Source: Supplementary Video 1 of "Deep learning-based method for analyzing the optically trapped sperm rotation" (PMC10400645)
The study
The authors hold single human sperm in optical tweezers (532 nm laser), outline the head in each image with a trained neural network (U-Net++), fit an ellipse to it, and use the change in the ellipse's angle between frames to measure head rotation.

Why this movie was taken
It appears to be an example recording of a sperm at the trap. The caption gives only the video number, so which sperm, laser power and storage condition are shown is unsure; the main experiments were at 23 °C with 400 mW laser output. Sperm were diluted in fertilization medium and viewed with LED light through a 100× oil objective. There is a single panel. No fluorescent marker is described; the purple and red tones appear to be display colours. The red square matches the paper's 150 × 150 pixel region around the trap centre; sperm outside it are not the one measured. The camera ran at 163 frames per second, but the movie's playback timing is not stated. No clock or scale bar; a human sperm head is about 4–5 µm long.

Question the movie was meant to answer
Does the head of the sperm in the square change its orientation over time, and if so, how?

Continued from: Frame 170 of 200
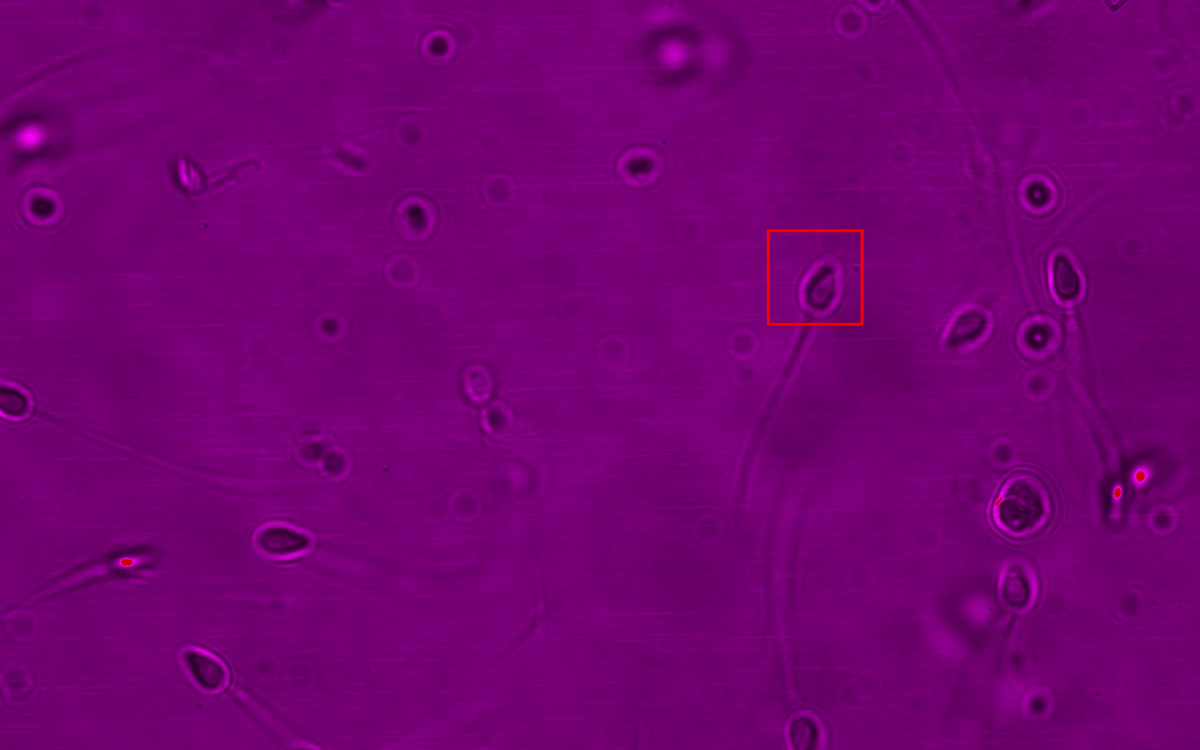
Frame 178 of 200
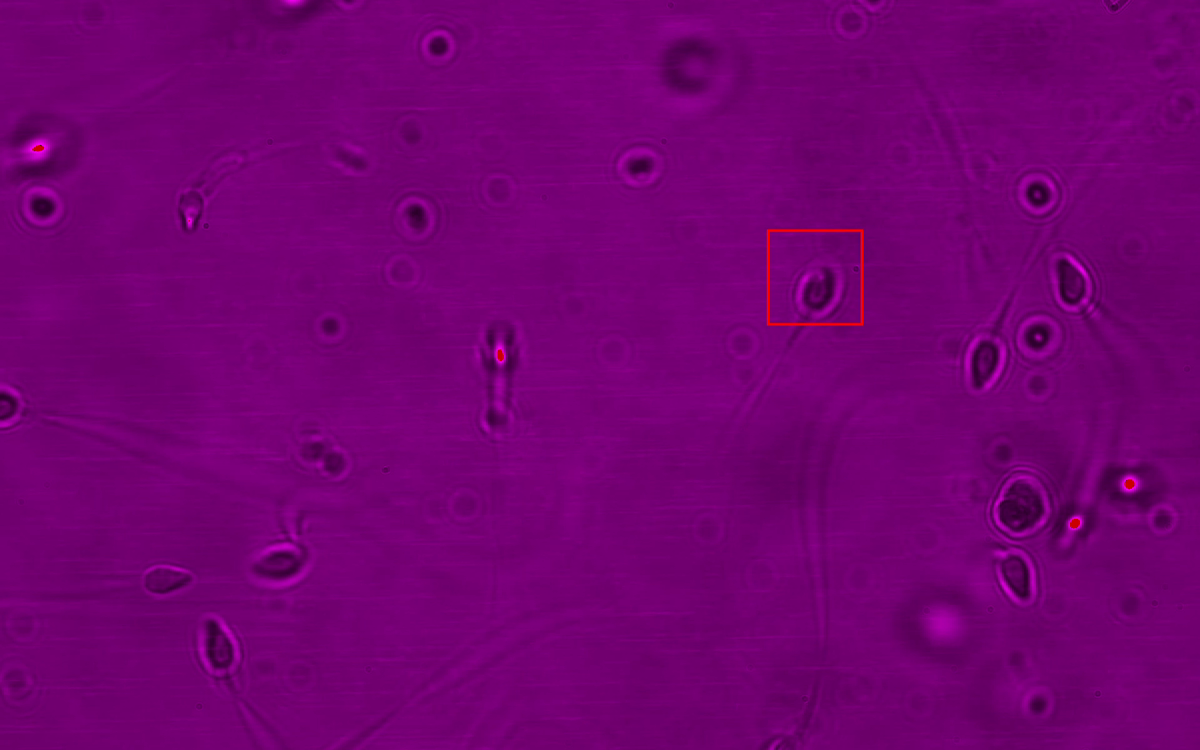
The trapped sperm rolls and leans a little further clockwise: its lopsided teardrop becomes a fuller, softer oval with a hooked pale band inside, its tilt grows by about 8-9° to just under 30°, and its centre barely shifts. More of the broad face is probably toward us again, though a small depth change could add to the softer rim. This view closely repeats the one at the previous clockwise extreme, the same hooked band with the same oblique tail, so the head probably returns to a similar roll angle at a similar point of the swing. The flagellum straightens from a smooth arc into an oblique line, turning with the head, and fades sooner, so the bend has probably travelled on or carried the tail out of focus.

The untrapped sperm to the left of the box goes from a faint oval to a bright, narrow, probably edge-on profile, which supports rolling over simple departure from focus. Near the granular cell, another sperm swings its head downward and advances, its tail straight behind it. The jump again hides the path and rate.

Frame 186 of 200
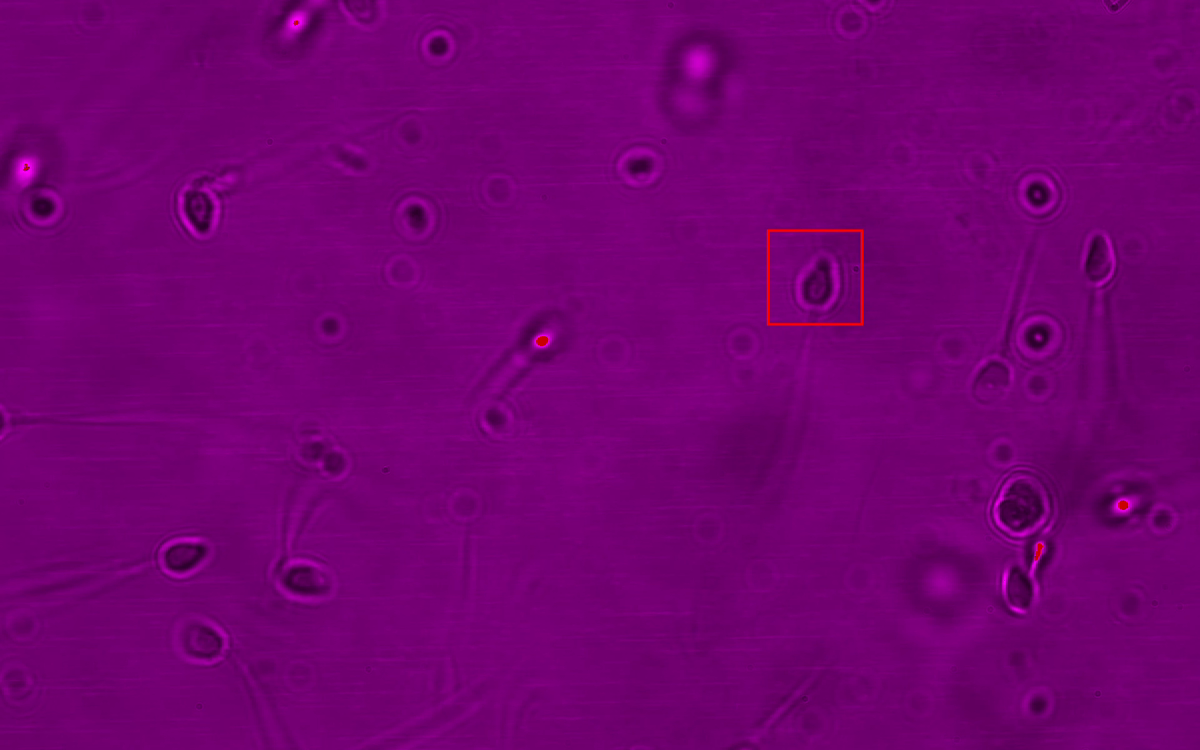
The trapped sperm rocks back toward upright and rolls as it does so. Its head turns counterclockwise by roughly 10-15°, and its soft oval with the hooked pale band becomes a darker, tapered teardrop, while its centre stays in the trap. The flagellum swings with it, from an oblique line to a faint, doubled one trailing almost directly below. The tail just behind the neck is barely visible, probably because a dynein-driven bend carries it out of focus. The tapered head thus comes with a poorly visible proximal tail, again weakening the pairing of roll with tail visibility.

The untrapped sperm to the left of the box veers clockwise by about 40° yet stays bright and narrow, so a free cell can turn in-plane with little visible roll. Beside the granular cell, a bright, edge-on sperm advances until its head overlaps the sperm beneath, which tilts slightly; contact could explain that tilt, though they may lie at different depths. One jump still hides the path and rate.

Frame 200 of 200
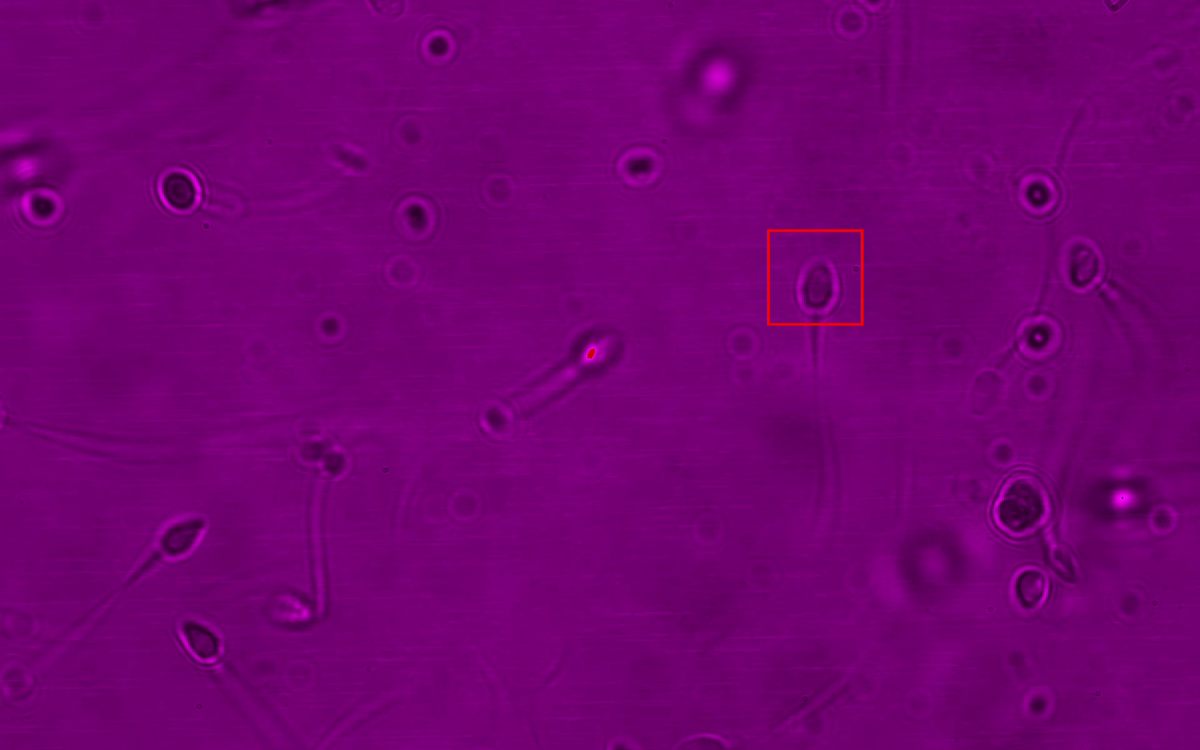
The trapped sperm finishes its swing upright and rolls back toward its broad face. Its dark, tapered teardrop becomes a paler, rounder oval, its axis turns counterclockwise by about 10° to near vertical, and its centre stays in the trap. The flagellum swings from an oblique path to one directly below the head; its first stretch reappears and the rest curves gently the other way, probably because a dynein-driven bend has passed on or reversed.

Beside the granular cell, the sperm that overlapped now separate: the bright one turns away as a narrow teardrop, while the other rounds up nearly in place. Any contact was therefore brief. The free swimmer left of the box advances nearly one head length, still narrow and bright.

Overall, the boxed head does change orientation: it rocks between near vertical and roughly 45° clockwise and repeatedly shows different roll views. Its beating flagellum is the likely driver, but the laser's share, the rate and any full turns remain unresolved.

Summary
The trapped human sperm is a flagellar motor whose head is held while its tail keeps beating. Dynein slides axonemal microtubule doublets to bend the flagellum, and the reaction on the head probably provides most of the turning torque; the trap resists travel more than rotation. Times are frame numbers, because playback timing is unstated; the 200 frames hold only 26 distinct views, each repeated for about eight frames.

The head leaned about 15° clockwise of vertical at frame 1, 35-40° at 18, 15-20° at 34, about 45° at 50 and 0° at 66-74. It leaned again to 30° at 90, returned to 10° at 114, reached 25-30° at 138, came back to 0-7° at 154-162, leaned just under 30° at 178 and ended at 6-10° at 200. The first stretch of tail turned with it almost as one piece, with a neck kink of up to about 10° (98). The outline also changed between broad oval and tapered teardrop, probably by partial rolling, with no fixed relation to head angle or to how clearly the tail showed. The head's centre moved by only about a tenth of a head length while neighbours swam off in different directions, which argues against bulk flow. The round particles are probably stuck to the glass, so their stillness says nothing about flow.

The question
Yes, the boxed head changes orientation, but the movie answers only partly how. In-plane rocking is clear, with five clockwise extremes (18, 50, 90, 138, 178) and returns between them, over a range of about 0 to 45°. The ellipse angles printed on the companion Supplementary Video 4, made from the same views, agree closely (178°, that is -2°, to 46°), except at 42-49, where an incomplete outline reads 40° and the head itself about 23°. No lasting net turn is evident. Rolling is likely but less certain, because focus also affects the outline; the best evidence is the slim teardrops at 10, 74 and 162 against the ovals at 66, 98 and 154. An in-plane ellipse angle would largely miss roll. Free swimmers often advance half to one head length, roughly 2-5 µm, per jump, so views are probably tens to hundreds of milliseconds apart. Tethered human sperm beat at about 20 Hz in other work (PMC5680276), so the apparent rhythm may be a slow alias of a faster one, and full turns could be hidden. With no change in laser power, the laser's share cannot be separated from the flagellum's.

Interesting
1. The head rocked to both sides of a mean tilt near 20° instead of drifting round. In models a single-beam trap does not hold a red blood cell's angle about the beam (PMC9867239), and human sperm tethered by the head slowly revolve (PMC5680276). A nearly symmetric beat, a polarisation-preferred axis, or too short a recording could explain this. The stable mean is well supported, its cause is not. Rotating the laser polarisation, comparing immotile cells and recording for longer would separate these.

2. None of the 26 views was clearly edge-on, although free neighbours often were and human sperm held horizontally in other traps rolled at about 8 Hz (PMC9790903), with full turns also reported. A steady full roll should have shown edge-on views in a sample this size, so back-and-forth or uneven rolling is more likely, unless sampling happened to keep step with the roll. Confidence is moderate. Continuous full-rate imaging in several focal planes, with the trap switched on and off, would test this.

3. The untrapped sperm beneath the granular cell pivoted and changed outline throughout, yet hardly travelled (74, 114, 154, 200). It may be loosely stuck to the glass, or its motility may be weak or asymmetric. Local turning is well supported, adhesion is a guess. Gentle flow, non-stick coating and tail tracing would distinguish these, and such cells could serve as a laser-free control.

